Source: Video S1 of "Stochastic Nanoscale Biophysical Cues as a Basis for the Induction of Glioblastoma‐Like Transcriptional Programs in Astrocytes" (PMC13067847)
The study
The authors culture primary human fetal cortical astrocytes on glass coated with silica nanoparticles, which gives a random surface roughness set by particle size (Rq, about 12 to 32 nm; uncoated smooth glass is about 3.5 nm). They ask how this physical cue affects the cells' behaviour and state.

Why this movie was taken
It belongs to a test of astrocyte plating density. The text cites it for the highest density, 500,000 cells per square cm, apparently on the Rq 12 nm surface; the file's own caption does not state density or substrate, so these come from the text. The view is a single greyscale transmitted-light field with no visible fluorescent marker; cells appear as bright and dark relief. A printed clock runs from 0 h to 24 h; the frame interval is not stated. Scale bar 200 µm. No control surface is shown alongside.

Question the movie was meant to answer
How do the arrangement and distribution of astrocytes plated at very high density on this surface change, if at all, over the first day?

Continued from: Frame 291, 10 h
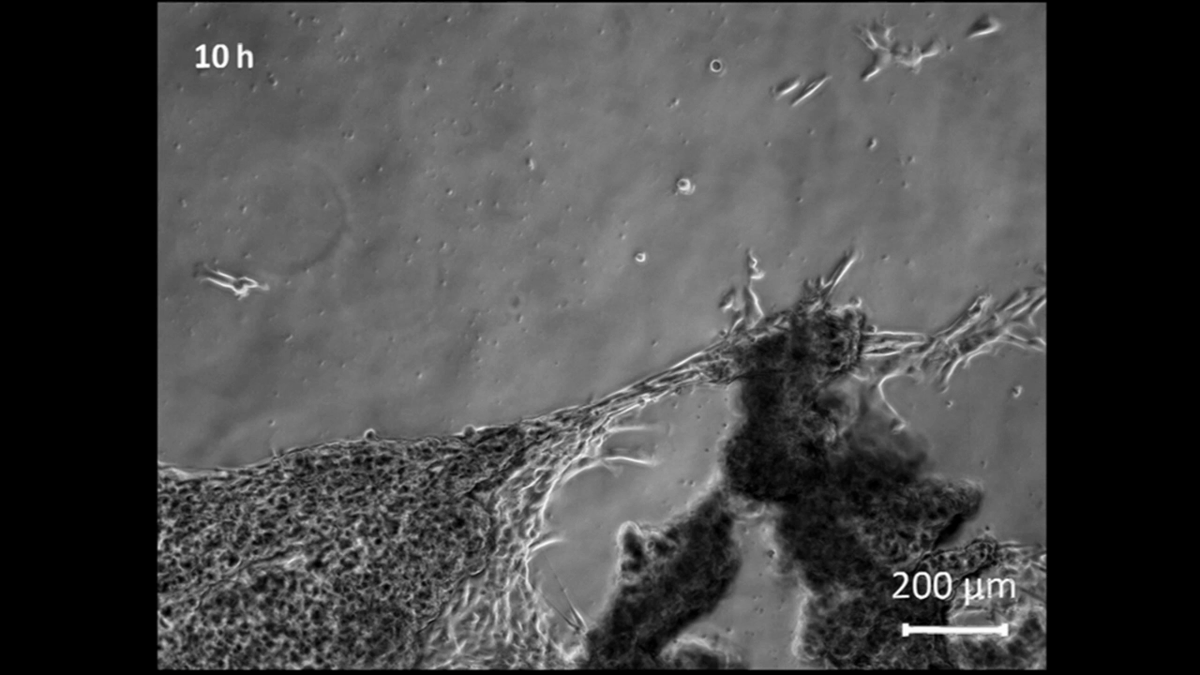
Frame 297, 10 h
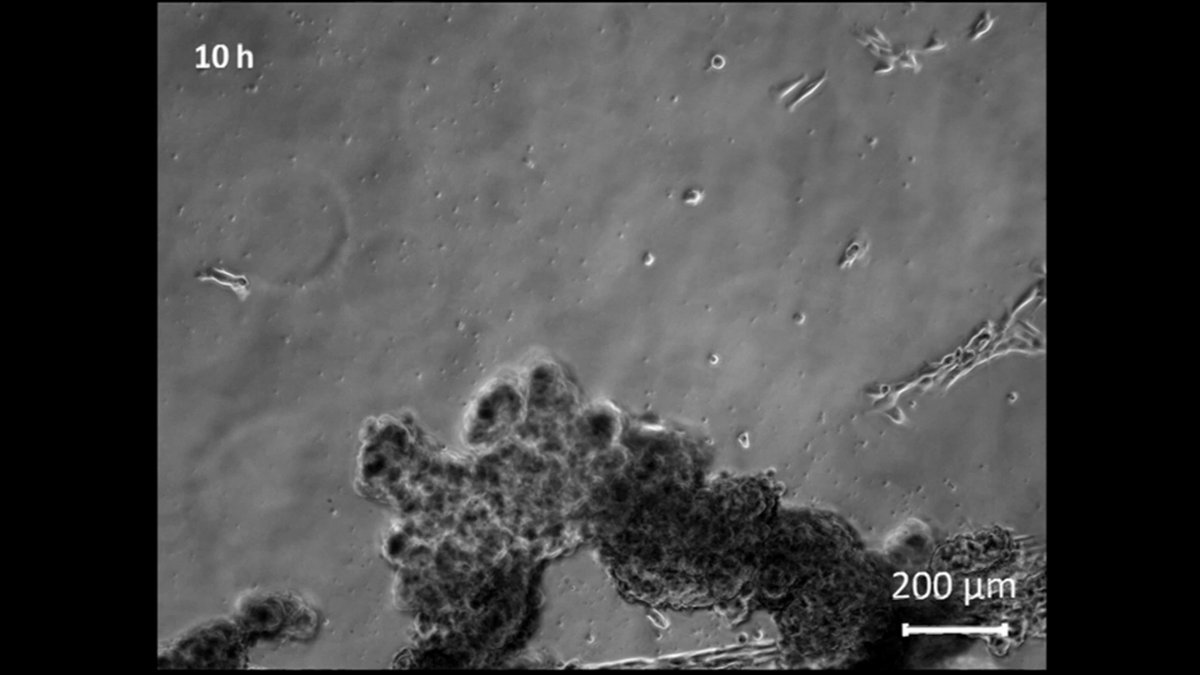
The last broad anchored part of the astrocyte layer has now let go, and the cells have balled up into thick, lobed aggregates. In one step under the 10 h label, the lower-left layer, its fibre-trailing rim and the taut border leading into the cord all disappear, so the grip I noted there was temporary. A lobed mass about 1 mm long now lies across the lower field, probably combining that layer with the earlier opaque mass, although material may also have drifted in or out.

Its rounded lobes suggest that junctional cohesion and cortical actomyosin are minimising free surface, as in other cell aggregates. The cord has broken: its right-hand piece swings toward the mass side but stays extended, so it probably keeps some anchorage. Another aligned strand is stretched along the lower edge. The isolated upper cells remain spread in place, again pointing to collective tension, rather than general loss of adhesion, as the main cause.

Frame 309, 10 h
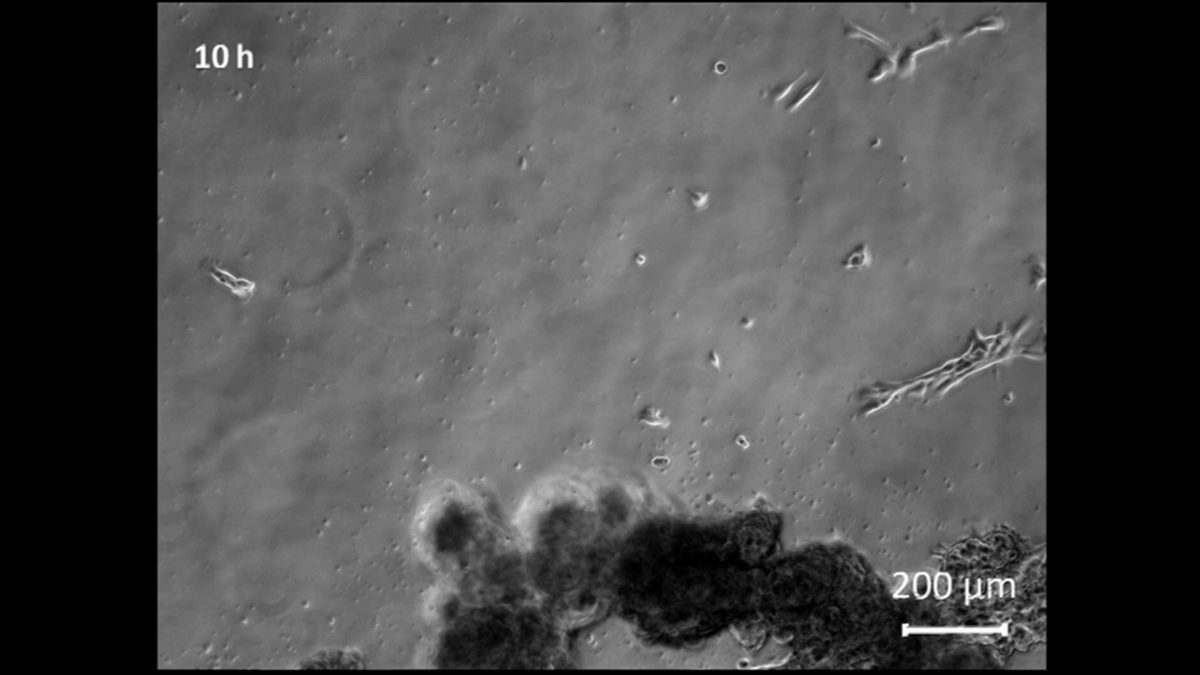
The astrocyte aggregate is compacting, probably as cortical actomyosin and cell-cell adhesion keep shrinking its free surface after most grip on the glass is lost. In one step under the 10 h label, its upper lobes draw back about 250 µm and its left side about 100 µm. The dark central part becomes narrower and more opaque, as expected if cells pack into a thicker body. The left lobes blur, suggesting they now rise above the focal plane. Some of the mass may simply have shifted below the field, as the lower-left piece mostly has, so volume loss cannot be inferred.

The strand along the lower edge is largely gone, while the right-hand cord fragment keeps its inner tip but draws its branches together, consistent with surviving anchorage under tension. At the upper right, the few adherent cells stretch into a thin chain, so these astrocytes still spread and probably pull on one another. Small cells or fragments lie on substrate the mass has just uncovered.

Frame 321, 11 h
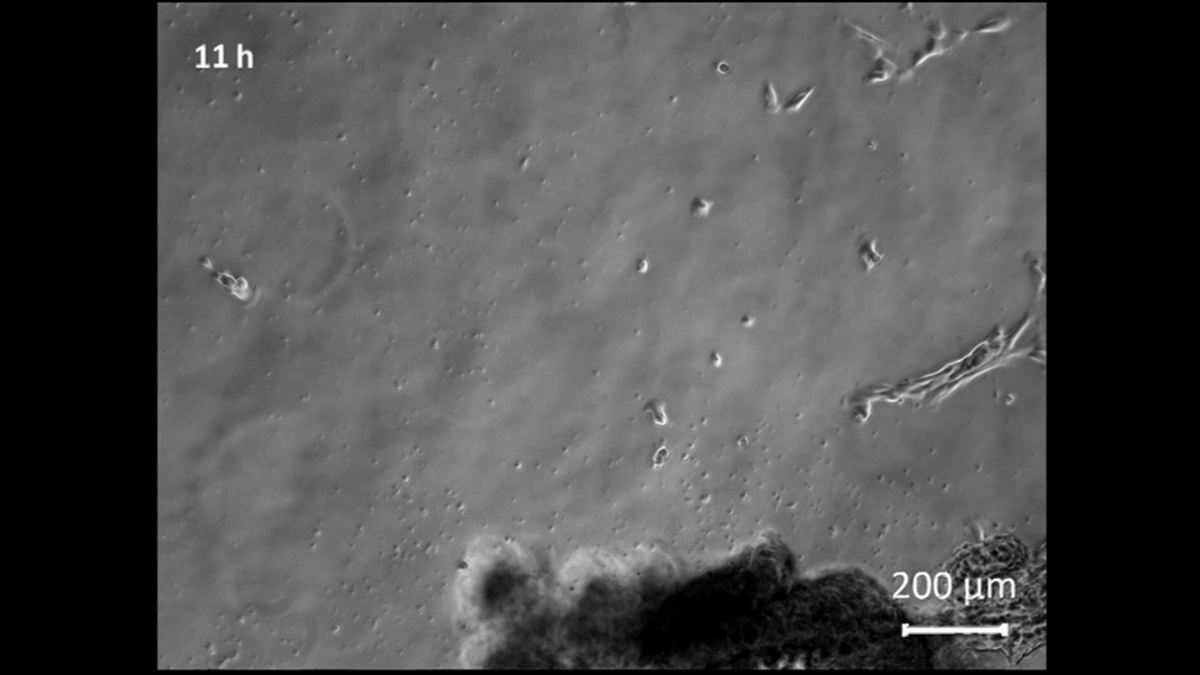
The astrocyte aggregate keeps drawing in, with its least attached end moving most. In one step of about 20 minutes, its left lobes shift about 100 µm down and 90 µm inward, while its right shoulder moves only about half as far. This uneven motion suggests the mass is being pulled or pivoting toward the lower-right patch, which still lies beside it and probably serves as an anchor. Actomyosin contraction is the likely source, but drift of a floating mass could contribute. The notch beneath the mass has passed out of view or closed, so compaction cannot be measured.

The right-hand cord narrows and straightens while its inner tip holds, and a new strand links it to a cell at the right edge, as expected if anchored cells pull on one another. Several isolated cells reshape in place, and two once-parallel cells at the upper right now splay into a V. These cells remain adherent and active. One small body above the mass shrinks to a faint ring but keeps its place, so it has probably rounded up rather than detached.

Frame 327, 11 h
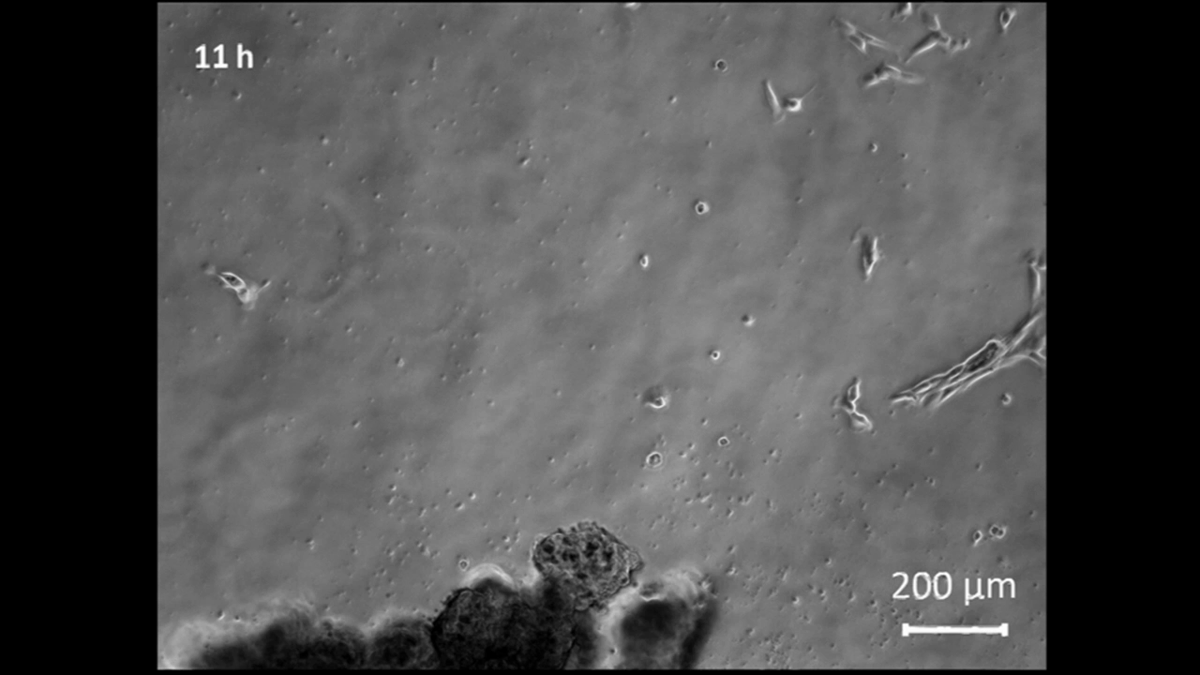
The astrocyte aggregate has lost its hold at the lower right and moved sideways as a body, so the patch I took for an anchor gave way. In one step under the 11 h label, that patch leaves bare substrate and two small round bodies. A rounded, similarly granular lobe now sits on the mass roughly 750 µm to the left. It may be the patch folded over, but the right side of the mass itself retreats only about 400 µm, so it could equally be another lobe rolled into view. The left side of the mass reaches the far edge of the field. Isolated cells hold their places, so this is true displacement. Recoil toward attachments out of view or drift of a floating mass could drive it; compaction alone could not.

The cord has broken near its inner tip: the tip cells stay put as a two-lobed pair and the rest draws back about 60 µm, supporting tension against firm local anchorage. The upper-right chain separates into individual spread cells. Several lone cells round up, perhaps from weakening adhesion, division or death.

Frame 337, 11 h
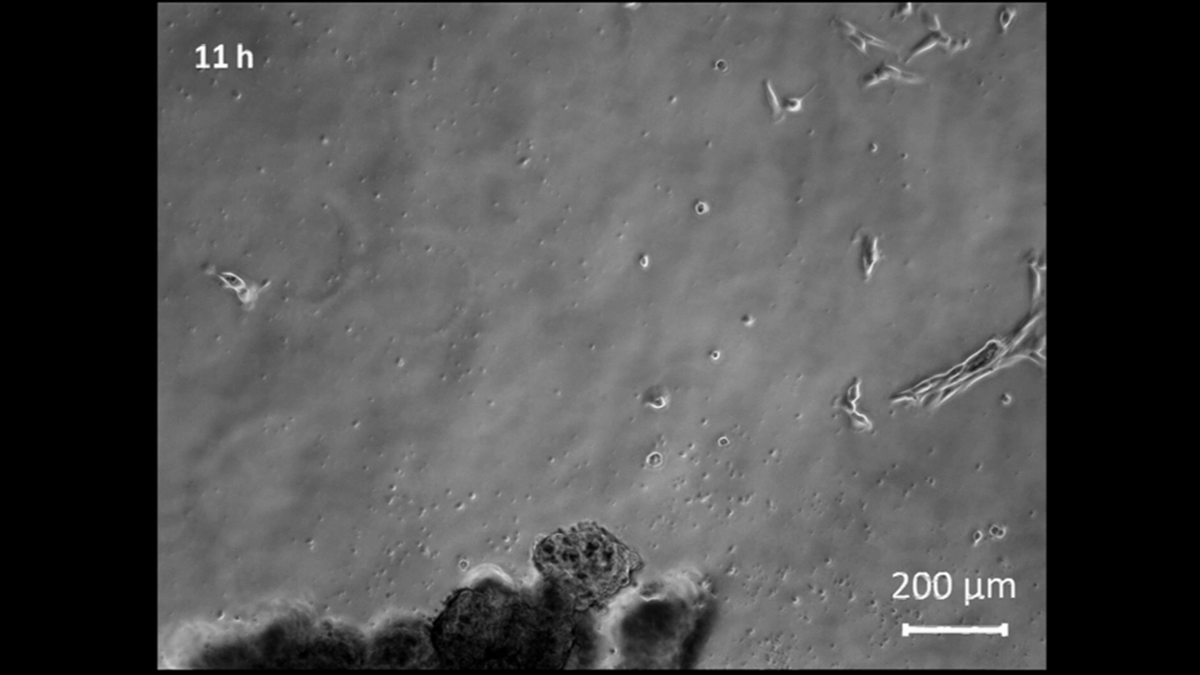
The astrocyte aggregate and the remaining adherent cells have not visibly changed. The lobed mass, the rounded lobe that may have come from the lower-right patch, the broken cord and its two-lobed tip pair all keep their outlines and places, and so do the isolated cells. Even the small round bodies on the bare substrate, which should shift most easily, stay exactly where they were.

This is most likely the same time point held on screen under the 11 h label, because live, spread astrocytes would normally ruffle or reshape a little. The stillness therefore does not show that the mass has re-anchored, that tension in the cord has run out, or that the rounded single cells have stopped changing. Whether those cells respread, divide or detach, and whether the mass keeps moving, remains open.

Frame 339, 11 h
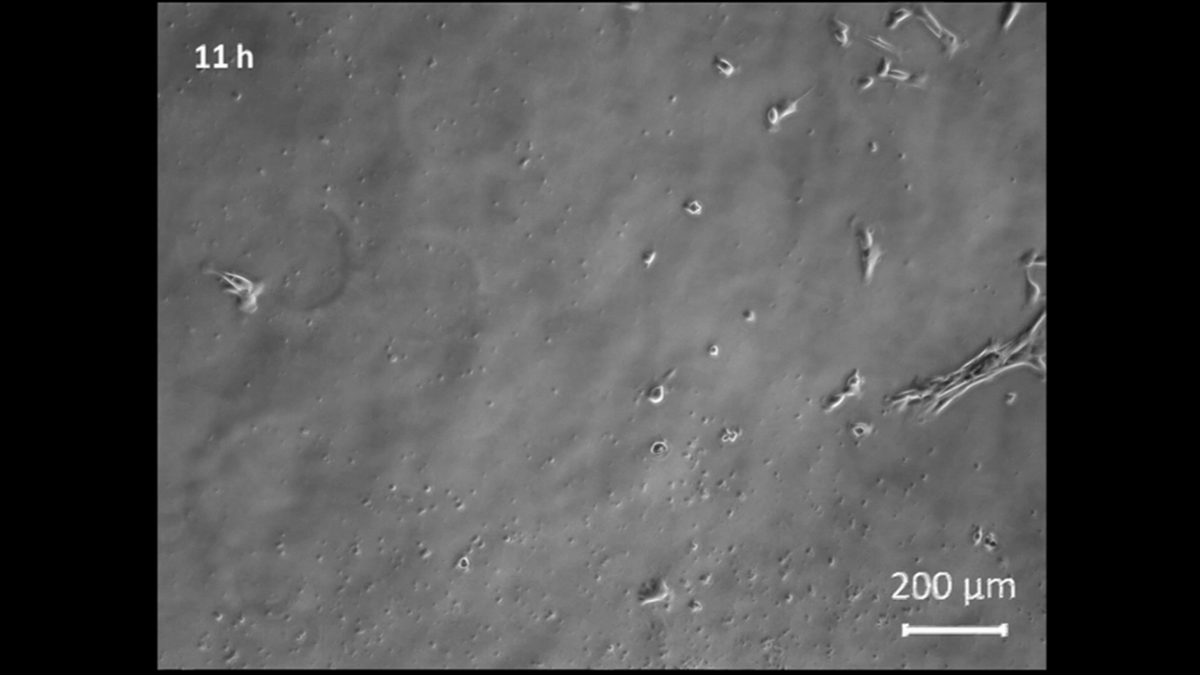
The astrocyte aggregate has lost its last visible hold here and left the field as a body. In one step under the 11 h label, its uppermost lobe moves at least 300 µm, past the lower edge. The uncovered substrate keeps only scattered small bodies and one rough, flattened piece, probably a cell or fragment torn from the mass. Contraction toward attachments out of view or drift of a floating mass could explain this, but compaction alone could not, and its fate is now unknown.

The sparse cells stay near their places and keep reshaping, so adhesion persists outside the aggregate. A rounded cell near the centre extends a thin process, which suggests respreading rather than death, while the V-shaped pair at the upper right becomes a rounded body with one process. The cord's tip holds but its strands loosen, fitting reduced tension. The nearby two-lobed pair elongates, leaving a round body below it, perhaps a separated cell.

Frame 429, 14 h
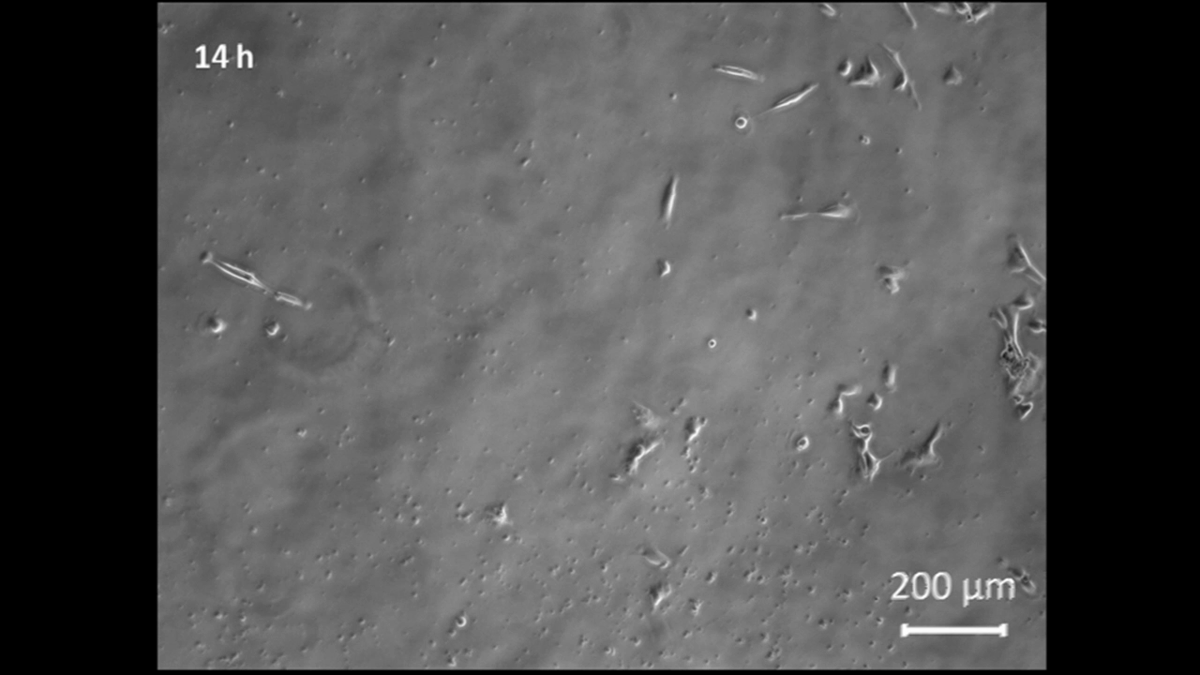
With the sheet gone, the remaining astrocytes act more as individuals, and the cord, its last cohesive piece, breaks up. By about 13 h the cord loses its thin link to the right edge, so the outer end fails first while the inner tip still grips. Instead of snapping back, it stays extended and fans into slender cells, so it is probably held by many adhesions along its length. It then turns more upright and, in the last 20 minutes, under the 14 h label, draws into a knot at the right edge, leaving spread cells near its former lower end. Junctional tension probably outcompetes local grip again, on a smaller scale.

Elsewhere, a compact clump at the far left unfolds into two end-to-end spindles, and the lone cell above centre elongates, so rounding was reversible for some cells. Above the cord, two bodies linked by a thin bridge separate around 13 h; division or ordinary cell parting could explain this. No new large aggregate forms.

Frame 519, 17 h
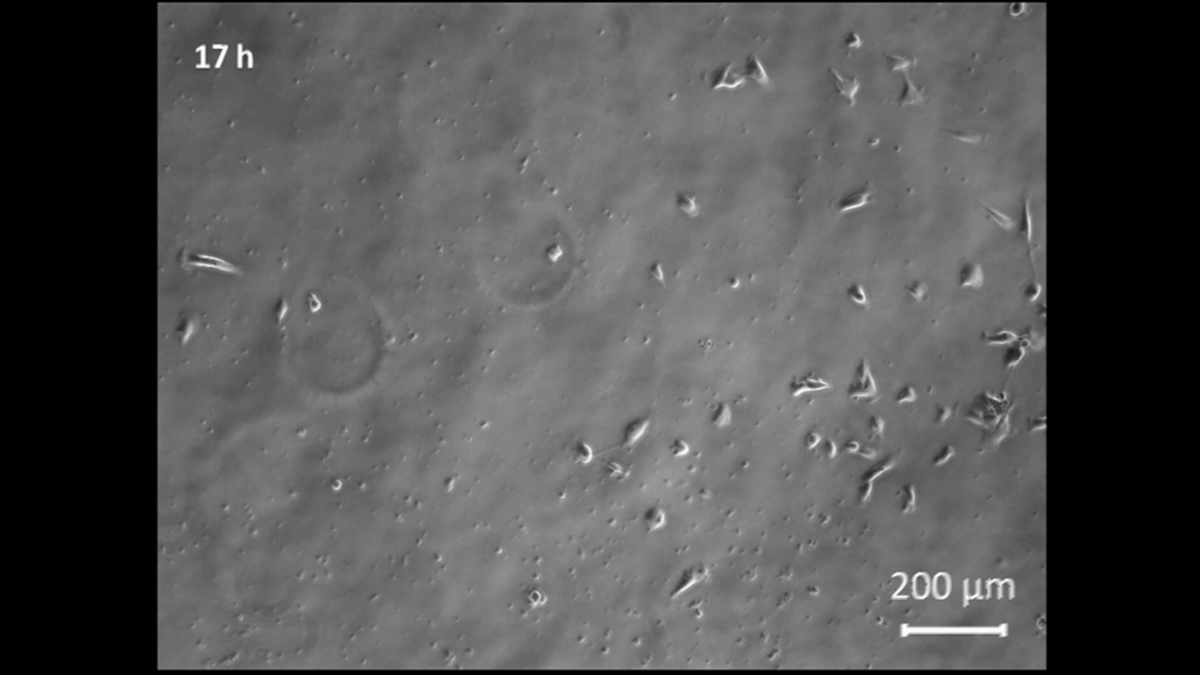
The remaining astrocytes are dispersing, with cell-cell attachments giving way to individual migration. The knot at the right edge packs tightly early in the 15 h period, then loosens, stretches into a diagonal bundle by 16 h and shortens to a small clump by 17 h, as separate cells appear around it. I read its formation as tension outcompeting grip; that was at most temporary. Cells can probably regain integrin traction and pull free of their junctions once no large sheet drags on them.

The chains left of the knot repeatedly join, rearrange and split, leaving mostly single cells by 17 h. A brief chain along the upper right also breaks up, and the end-to-end spindles at the far left part and shorten. Many cells are now compact or triangular rather than slender, perhaps because they are no longer stretched between neighbours.

More separate cells are visible, but dispersal, immigration and division cannot be distinguished. One body appears on bare substrate left of centre in the last step, probably settled from the medium.

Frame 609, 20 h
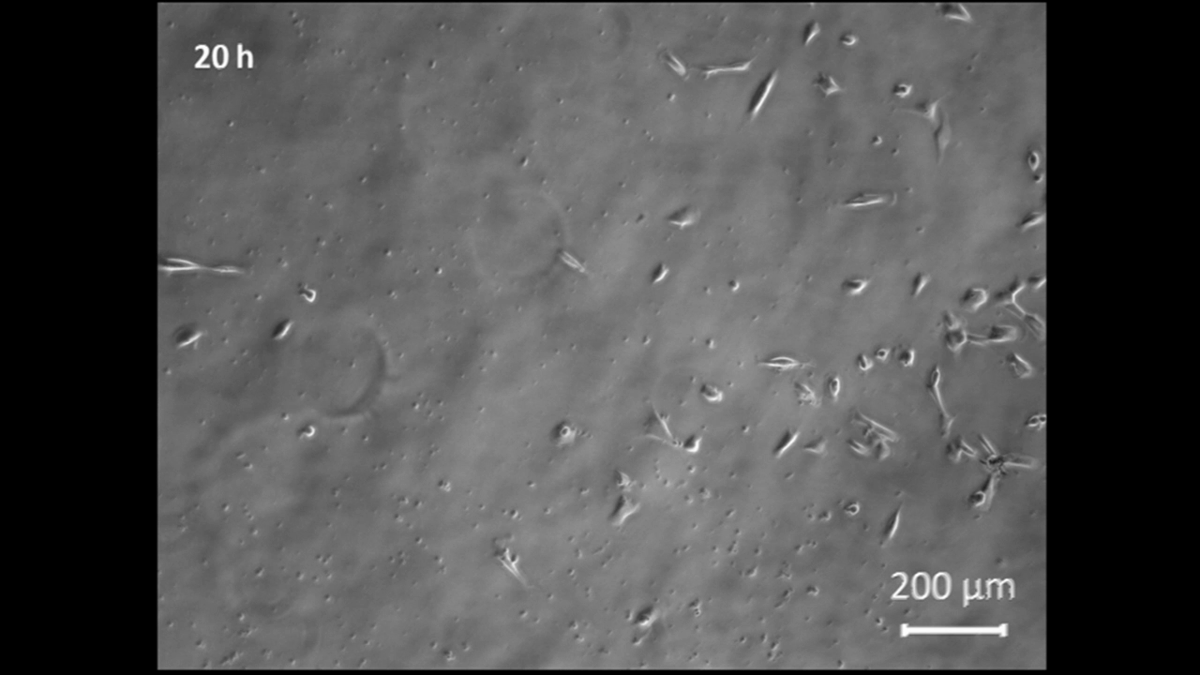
The astrocytes keep exchanging contacts, so the simple shift to individual migration I described by 17 h was too strong. At the right, the small clump lengthens into a diagonal bundle by 19 h and its upper cells separate as a chain. The remainder briefly compacts, then opens into a star of outward-pointing cells by 20 h. Protrusions gripping the glass are probably pulling against the core's junctions. Just above, cells join, branch and partly separate, without collapsing into a large mass.

Elsewhere, many compact cells become slender again, including the body left of centre that I thought had settled; it was probably a living cell that has now spread. Near the top, two neighbours draw out a thin link by 19 h, then part into spindles by 20 h. Left of the branching chains, an elongated cell gives way to two small round bodies, possibly daughters, though mitosis is not resolved. Adhesion and motility therefore persist at low local density.

